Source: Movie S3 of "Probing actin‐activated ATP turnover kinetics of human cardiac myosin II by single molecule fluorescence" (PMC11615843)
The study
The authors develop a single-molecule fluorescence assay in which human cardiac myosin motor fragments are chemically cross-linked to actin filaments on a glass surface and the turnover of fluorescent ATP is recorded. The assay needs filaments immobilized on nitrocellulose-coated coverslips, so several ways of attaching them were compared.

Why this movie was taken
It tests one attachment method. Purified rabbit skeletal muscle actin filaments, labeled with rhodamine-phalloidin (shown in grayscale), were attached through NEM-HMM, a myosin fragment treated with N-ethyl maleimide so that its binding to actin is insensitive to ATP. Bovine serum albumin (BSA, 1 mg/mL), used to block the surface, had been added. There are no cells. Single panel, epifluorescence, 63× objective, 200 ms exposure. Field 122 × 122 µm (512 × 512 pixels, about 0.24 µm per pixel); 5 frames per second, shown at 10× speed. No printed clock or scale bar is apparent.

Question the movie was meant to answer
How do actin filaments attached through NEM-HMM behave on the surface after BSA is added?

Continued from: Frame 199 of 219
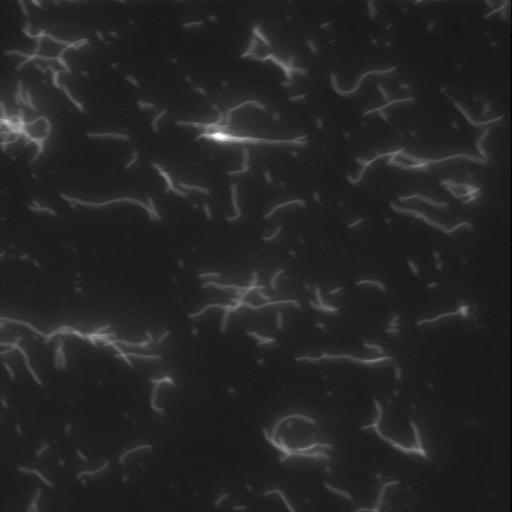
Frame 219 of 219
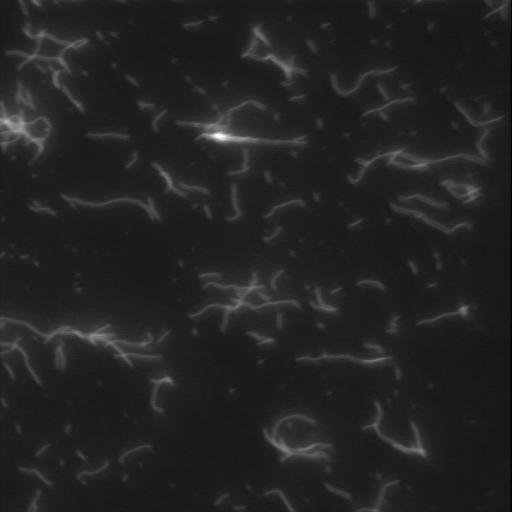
The actin did not visibly change over this final interval, about 4 s if every recorded frame is shown. With the preceding pause, this patch has now held for roughly 7.4 s. The open ring, the triangular overlap, wavy strands and hooks keep their shapes, and separate fragments about 3–5 µm long hold their positions to within about 0.1 µm and their angles to within a few degrees. By my estimate, a 3 µm filament on one flexible tether could turn by some 50° in 4 s, so these most likely have at least two contacts each. Nothing glides, shortens or breaks, every separate fragment that can be followed is still there, and brightness falls only about 6%, so bleaching is slow here. A few specks near the detection limit flicker too weakly to count as binding or release.

Across all the patches viewed, then, actin stays immobilised with BSA present, although coverage is uneven. NEM-HMM tethering is the likely main cause, but direct adsorption, and what BSA itself changed, would need no-NEM-HMM and before-BSA controls.

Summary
Rhodamine-phalloidin actin filaments lie on nitrocellulose, held by NEM-HMM, whose modified heads should keep gripping actin even with ATP. BSA covers bare surface but does not itself tether. If every recorded frame is shown (0.2 s each, about 44 s in all, the first six dark), actin on the first patch holds its tips, bends and crossings from about 1.4 to 20 s. Early fading and smearing came from the light coming on and from focus, not release; the slow dimming afterwards fits bleaching.

From about 20.4 to 36 s the stage visits fresh patches, mostly in moves of 85–90 µm. All actin structures shift together, whatever their orientation. The fastest move passes almost 90 µm in about one frame interval, roughly 400 µm/s, far faster than myosin glides actin. After each stop, filaments are fixed again, and wherever surface is seen before and after a move, the separate fragments match one by one. The last patch stays still for about 7.4 s, until the end. Short fragments keep their angles and hooks do not relax, so most filaments probably have several contacts. Coverage is uneven, from isolated fragments to dense clumps.

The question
With BSA present, actin filaments stay immobilised: I saw no convincing gliding, pivoting, shortening or detachment. The movie answers this clearly for filaments already attached, at optical resolution and over seconds to about 20 s. The best evidence is frames 35–101 on the first patch, the matched views before and after the stage moves (for example 118 and 121 across the fastest one), and 182–219 on the last patch, where fragments hold position to about 0.1 µm. Frames 104, 146 and 164 show stage motion or defocus and cannot test attachment. Only the move between 163 and 167 leaves no common surface to compare.

Companion movies give a contrast. With streptavidin attachment, some filaments visibly change shape or angle even before BSA (Movie S1), and the caption of Movie S2 reports increased detachment after BSA. Those movies use another dye and are noisier, so the comparison is qualitative.

The movie only partly explains the result. It has no before-BSA view of this NEM-HMM surface, so early losses and BSA's own effect are unknown. Without a no-NEM-HMM control, tethering cannot be separated from direct adsorption. ATP resistance is not tested visibly either.

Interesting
First, tight hooks and rings about 5–10 µm across persist for seconds. Bending strain may be trapped by tethers or crossings, which could alter myosin binding or ATP turnover locally. In other work, actin adsorbed on NEM-treated myosin gave persistence lengths consistent with published values for actin (PMC11786770), so gentle bends may be thermal shapes frozen at landing, while tight rings need extra holding. I am confident they persist, less so of the cause. Test: vary NEM-HMM density, measure curvature relaxation, and compare turnover on bent and straight segments.

Second, clumps, star-like overlaps and forks recur on several patches. Two-headed NEM-HMM might cross-link filaments, or they may tangle before landing. Confidence in cross-linking is low. Test: image filaments in solution and as they land, and compare with single-headed NEM-S1 or another tether. Clumps could also make the amount of actin per area misleading in a turnover assay.

Third, on every patch measured, structures longer than about 12 µm lie mostly along one axis, the one the stage travels, while short fragments show little alignment with it. In Movie S4, where actin was cross-linked to the surface, short and long filaments alike are strongly aligned. Loading flow may align filaments before contacts fix them, with NEM-HMM perhaps catching short pieces before they line up; confidence is moderate for alignment and low for the reason. Test: vary flow speed and direction, and measure angle against length for both attachment methods.

